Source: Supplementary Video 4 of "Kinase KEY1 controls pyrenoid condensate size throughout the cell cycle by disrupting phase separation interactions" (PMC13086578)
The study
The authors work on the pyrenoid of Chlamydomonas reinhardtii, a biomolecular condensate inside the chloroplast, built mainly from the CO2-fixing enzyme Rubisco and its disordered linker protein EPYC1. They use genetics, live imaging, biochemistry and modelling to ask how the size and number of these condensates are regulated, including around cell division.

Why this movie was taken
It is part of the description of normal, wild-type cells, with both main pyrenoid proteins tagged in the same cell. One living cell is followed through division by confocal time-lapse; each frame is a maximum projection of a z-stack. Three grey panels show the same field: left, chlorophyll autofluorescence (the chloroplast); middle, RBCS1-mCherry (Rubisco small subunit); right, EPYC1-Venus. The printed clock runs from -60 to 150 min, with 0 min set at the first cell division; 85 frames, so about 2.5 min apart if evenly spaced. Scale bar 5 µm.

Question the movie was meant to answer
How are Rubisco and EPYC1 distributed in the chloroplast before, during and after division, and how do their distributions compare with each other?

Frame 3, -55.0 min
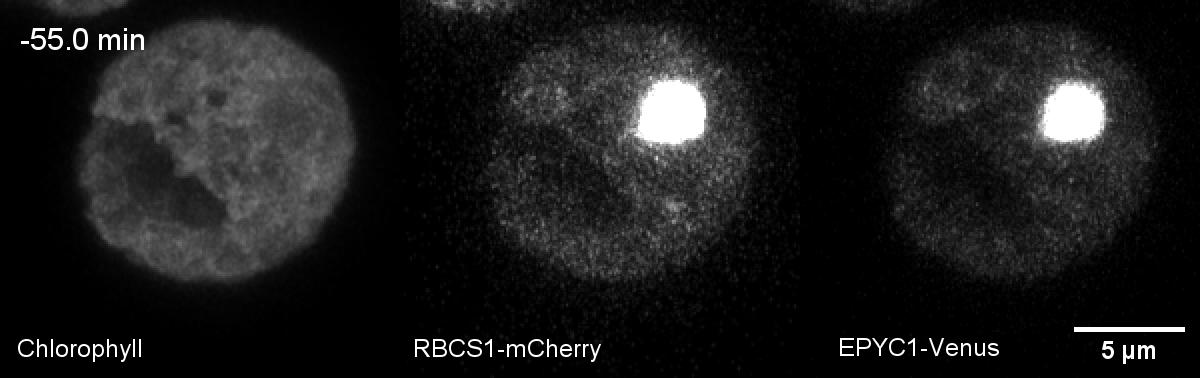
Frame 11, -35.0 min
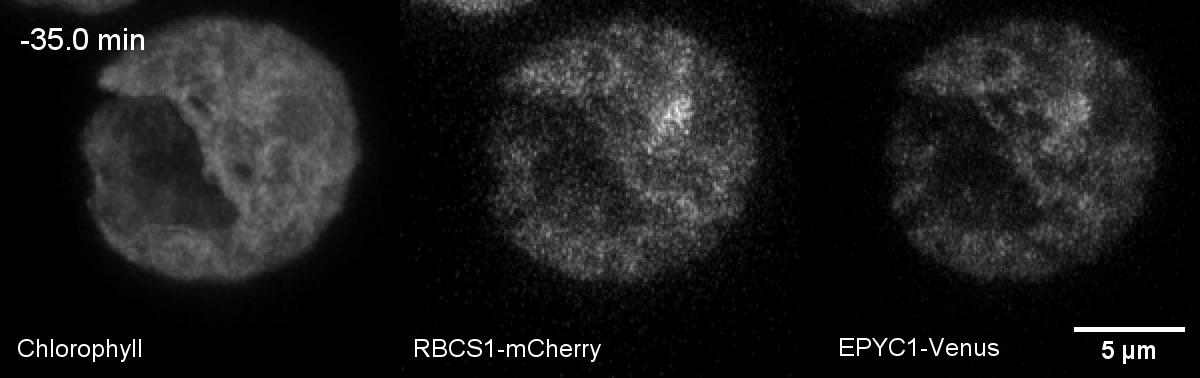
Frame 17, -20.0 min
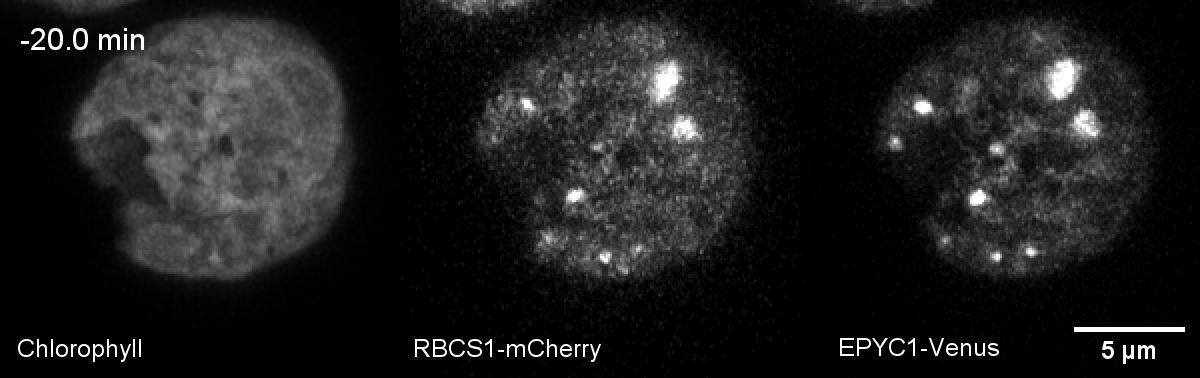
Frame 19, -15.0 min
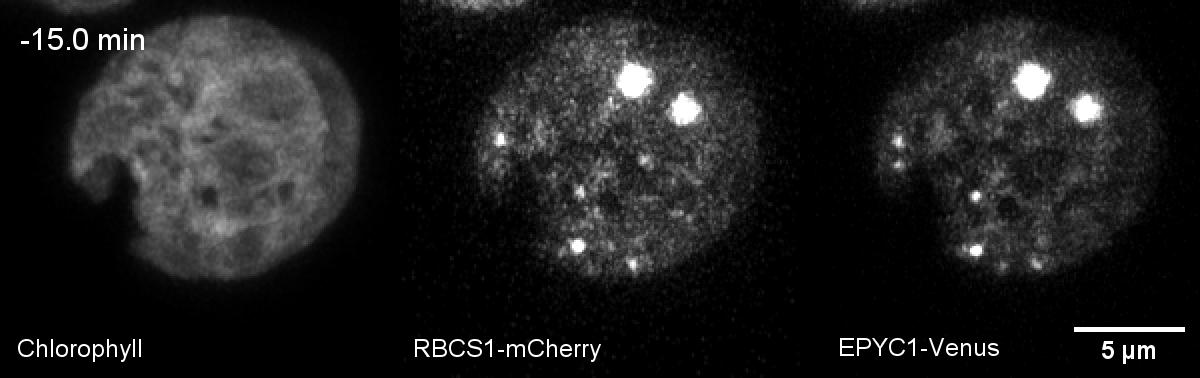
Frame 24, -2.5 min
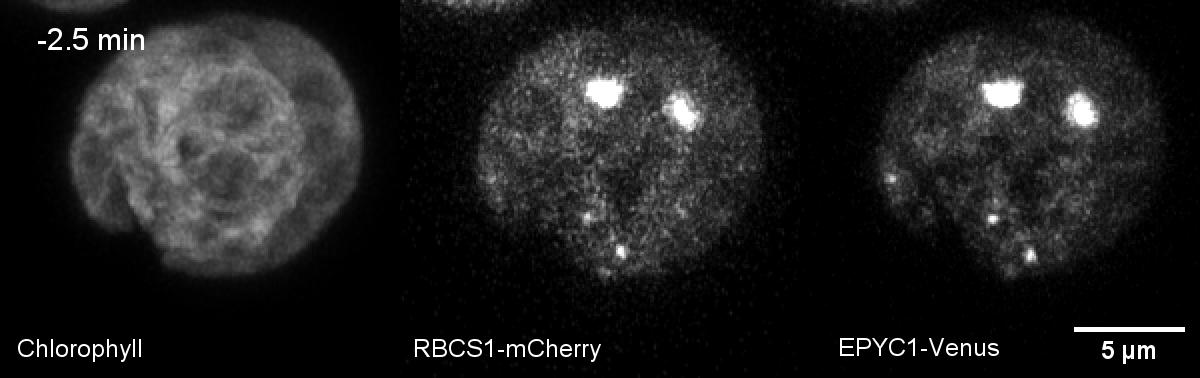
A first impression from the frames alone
Three dissolve-and-recondense cycles, each followed by new chloroplast partition, then an abrupt stop. Seen: both proteins are mostly diffuse near -32.5, 7.5 and 50-57.5 min and recondense at about -22.5, 17.5 and 65 min. No further dispersal follows up to 150 min. New chloroplast boundaries come about 15-20 min after each dispersal: a sharp-edged crescent from -17.5 min, an edge notch deepening at 12.5-22.5 min, and deeper clefts at 70-75 min. Inference: a cell-cycle signal resets condensate cohesion once per division round. The first dispersal is over well before the printed 0 min, and the second begins just after it, so the phase of dispersal relative to each cleavage is unresolved. Dispersal could belong to mitosis and recondensation to cytokinesis of the same round.

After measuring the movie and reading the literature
Pyrenoid dissolves three times in one dividing cell
In the one algal cell filmed here, the Rubisco–EPYC1 condensate dissolves and reforms three times and then stays condensed, which fits, but does not prove, a mother cell dividing three times rather than the usual two.

Two tests needed by the claim did not support it. Dispersal and chloroplast reshaping are not linked better than chance in this cell (p 0.19), and daughters cannot be counted reliably because they overlap in the projection. What stands is narrower.

In 1 of 1 cell, Rubisco and EPYC1 spread out three times, at about -30, 12.5 and 55-57.5 min, recondense after each, and do not disperse again up to 150 min. EPYC1 contrast runs 1.15, 0.52, 0.88, 0.50, 0.66, 0.56, 1.27, against scatter below 0.01 within a trough. In the first dissolution the diffuse signal rises, and at the last recondensation it falls, so protein is moving between phases. The third dispersal is weaker: it begins from small puncta and the diffuse signal does not rise.

The three largest chlorophyll remodelling peaks (-17.5, 32.5, 75 min) follow the troughs, but there are two further peaks, at -40 and 45 min. At the end there are more than four lobes by eye, and 6-9 or 13-15 EPYC1 objects depending on threshold. Three rounds of division is the simplest reading, and it is an inference.

Other cells both help and limit it. Dissolutions match divisions in the Video 2 wild-type cell (two and two) and in the rescued cell of Extended Data Fig. 2 (one and one). The key1-1 cells in Videos 2 and 3 do not dissolve (2 of 2). But the Video 3 wild-type cell divides twice with one long dissolution, and most Rubisco-Venus traces in Extended Data Fig. 2d do the same. One reset per round is therefore not general. Recondensation between rounds seems partial and sometimes undetectable.

The source paper already says the condensate dissolves before each chloroplast division and recondenses after, typically twice. One of three wild-type traces in Fig. 2c dips to zero three times and then stays condensed, without comment. Its model runs a single pulse. A review describes dispersal about 20 min before pyrenoid division, and cyclin B shows the same logic of returning only before a further division.

So this is a real but mostly ordinary result: a probable three-round example of a reported two-round behaviour. New is only that the dual-tagged cell does it in both proteins. Cause, by KEY1 or a cell-cycle signal, is untested here. Cells dividing once, twice and three times, filmed with a furrow or cyclin B marker, would decide whether the count holds.

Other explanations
1. Two divisions with an extra, weak third dispersal (about 25%). For: two divisions are typical in the paper; third dip prominence is only 0.11/0.04; remodelling does not pair significantly with dips (p 0.19). Against: more than four chloroplast lobes at the end.
2. One long dissolved state during divisions, with partial recondensation between rounds, visible only in some cells (not exclusive; about 40% as the better general description). For: intermediate EPYC1 CV 0.88 and 0.66 against 1.27 at the end; Video 3 and most Extended Data Fig. 2d traces. Against: clear intermediate recondensation in both channels here, in Video 2 WT and in the WT trace of Extended Data Fig. 2j.
3. Focus, bleaching, display scaling or splicing (<3%). Against: opposite changes of diffuse and condensed signal, no duplicate frames. The third dip alone is less protected, because its diffuse median does not rise.
4. Cleavage itself disperses the condensate (<10%). Against: the largest remodelling peaks come after the minima, and the paper reports key1-1 cells dividing without dissolution. For: the order is not significant in this cell.

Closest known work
Nearest: PMC13086578 (opened; the source): dissolution before each chloroplast division, two cycles typical, absent in key1; one three-dip trace plotted. Left as new: only that the dual-tagged cell of Video 4 also has three cycles, in both proteins.
PMC10473226 (opened; review covering Freeman Rosenzweig et al. 2017): partial dispersal about 20 min before pyrenoid division, transient puncta, ripening. Same event in one division; no count over three rounds in the passages read. The 2017 paper itself could not be read.
PMC9448001 (opened): cyclin B made and destroyed in each fission round, back only before a further division; a three-division cell is shown. Same logic, no pyrenoid.
PMC12632510 (preprint of the source; listing only).

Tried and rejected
Circular-shift test of dispersal against chlorophyll remodelling: p 0.19, not significant; five remodelling peaks rather than three. Exact daughter count: depends on threshold (6-9 or 13-15 EPYC1 objects). Diffuse rise as proof of the third dissolution: absent. Bleaching, focus, saturation, duplicate frames: do not explain the first two cycles. Matching the black Fig. 2c trace to this cell: unresolved. Video 3 WT as a replicate: came out against. Searches found no paper counting pyrenoid dissolutions per round.

